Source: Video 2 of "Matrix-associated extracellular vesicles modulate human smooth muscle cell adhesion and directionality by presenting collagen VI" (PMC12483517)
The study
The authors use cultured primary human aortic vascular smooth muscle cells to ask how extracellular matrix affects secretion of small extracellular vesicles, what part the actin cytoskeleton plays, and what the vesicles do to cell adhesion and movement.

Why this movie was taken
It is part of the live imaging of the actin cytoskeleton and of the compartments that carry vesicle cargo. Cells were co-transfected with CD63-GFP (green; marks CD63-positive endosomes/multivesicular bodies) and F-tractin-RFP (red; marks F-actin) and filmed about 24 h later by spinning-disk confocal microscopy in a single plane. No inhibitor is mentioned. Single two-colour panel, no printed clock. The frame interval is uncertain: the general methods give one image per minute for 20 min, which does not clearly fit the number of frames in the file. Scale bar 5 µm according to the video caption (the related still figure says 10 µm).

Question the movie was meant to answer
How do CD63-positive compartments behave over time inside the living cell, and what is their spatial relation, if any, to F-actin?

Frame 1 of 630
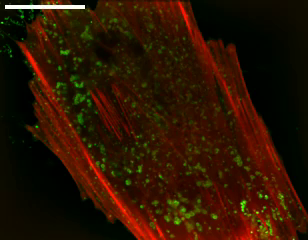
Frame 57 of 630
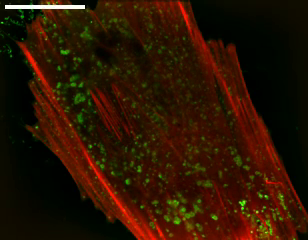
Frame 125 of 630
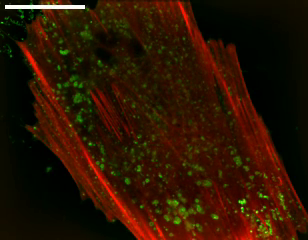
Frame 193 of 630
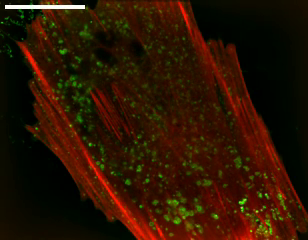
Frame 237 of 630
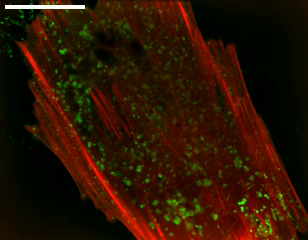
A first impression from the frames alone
One actin comet survives for a long time, looping and reversing through crowded endosomes. Seen: F-tractin brightens beside a small CD63 punctum, lengthens into a streak, hooks inward across the stress fibres, curls through a loop and doubles back. It then passes the CD63 column and thins near the margin, its old path fading behind it. Known: membrane vesicles in other cells can ride Arp2/3-dependent actin tails. Inference: a small vesicle, possibly a CD63-positive late endosome or multivesicular body, is propelled by local actin assembly. The background does not predict so long and winding a route in a cell whose stress fibres barely change. CD63 can be seen at the front at birth but not in mid-path, so the identity of the cargo is the main open point.

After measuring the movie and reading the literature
Endosome-tipped actin comet takes a looping route
In one living human artery muscle cell, one bright actin tail appeared, travelled a winding path with several sharp turns and faded after roughly two minutes, probably behind a small CD63-positive compartment; the paper already shows the last stretch of this same run.

Limits first. This is one comet in one cell in one movie. Cause was not testable: there is no Arp2/3 label, inhibitor, z-stack, second endosome marker or raw data.

The event itself is real. A small F-actin spot appears beside the right-hand stress fibres at about frame 21, grows into a streak and becomes a moving front with a fading tail. The file holds 168 distinct images. I tracked the front through 65 consecutive ones. It hooks inward, turns up, reverses in a tight loop, turns up a second time, makes a hairpin and runs down past the CD63 column, thinning by about frame 257. The path is 154 px for a net 30 px overall, or 137 against 18 px before the fade. The tail is about 18 px long and a given point dims to half in five images. By eye, neighbouring fibres stay put. The detector splits the event at u30-31, so a hand-over between two comets is unlikely but not excluded.

The first reader thought CD63 was lost in mid-path. Aligned on the front, a compact green spot sits about 1 px ahead of the actin; green minus blue is higher at the tip than in the tail in 48 of 57 images, but only 6 of 10 on the last leg. Several measurements count against reading this as CD63: the tip also shows blue, a red-only comet with delayed colour gives 9 counts of green (24 observed), and sudden red jumps elsewhere carry as much green. The authors' own stills do show a yellow-green tip in 3 of 3 panels. I put CD63 cargo at about 75%.

Best explanation: an actin comet moving a small CD63-positive compartment. The driving force, Arp2/3 dependence and multivesicular identity are inferences.

The paper reports this. Its text claims CD63-MVB propulsion by an F-actin tail, citing Video 2, and Figure 2C shows this very comet on its final, nearly straight leg. Birth, loops, reversals and fade are neither shown nor measured. Duration is about 110 s if still labels are min.sec, about 65 s if decimal minutes. The scale bars conflict, so speed is roughly 0.09 or 0.5 um/s.

Comets on vesicles, including a V-shaped route, are known from JMY/LC3 vesicles, and comets on endocytic vesicles from Lowe syndrome cells. No long comet occurs in Video 1. What remains is that the published stills make one wandering run look directed; interest is low.

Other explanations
1) Comet on a CD63-negative cargo (endocytic vesicle, autophagosome, intracellular microbe), green being codec lag or bleed: about 20%, overlapping the comet reading. For: blue excess, lag simulation, control jumps, weak last leg. Against: little green in the brighter tail; green about twice blue; yellow tip in Fig 2C. Test needed: raw two-channel data; not available. 2) Surface filopodium or ruffle: about 5%. Against: the old track fades in place while the head moves on and no fixed base is seen. Test needed: z-stack; not available. 3) Motor-driven vesicle on existing fibres or microtubules: about 3%. Against: the path crosses fibres and F-actin appears behind it. No microtubule marker. 4) Two comets handing over at a turn: about 7%. For: the detector splits at u30-31 with dimmer red there. Against: head position is continuous through u30 and the other turns. 5) Splice, drift or focus artefact: about 1%; judged by eye and by whole-frame differences and mean intensity.

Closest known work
Nearest: PMC12483517 (opened; source): same comet, same interpretation, final leg only. Left as new: only the full wandering path, turns, tail decay and end of this one event. PMC6314544 (opened): JMY/LC3 vesicles on comet tails in U2OS cells, JMY foci 0.35 um/s, stopped by CK666, including a V-shaped 'complex trajectory'; differs in cell and cargo. PMC4358339 (opened): Lowe syndrome fibroblasts with N-WASP/Arp2/3-dependent comets on endocytic clathrin-coated vesicles; differs in cargo and disease state. Abstract only: PMC2921345 (Toca-1/N-WASP motile vesicles), PMC3891563 (baculovirus comets). Taunton 2000 known only through the source's citation.

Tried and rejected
Other comets in the movie: besides this run, only an edge flicker and one small red flash near (182,60) at u160-168. Video 1 interior: no long comet. Spatial 4:2:0 chroma blur as the source of tip green: simulation gives 2.6 counts, rejected; temporal chroma lag gives 9, so it explains part and is not rejected. Static green puncta on the path: same points at later times give 1.0 +/- 0.5 counts, rejected. Red-jump control elsewhere in the cell did not clear the codec rival. Not run for lack of calls: comparison of tip colour between first and second held frames, and a registration-based drift measure. Literature searches found no closer paper on CD63/MVB or smooth-muscle comets.

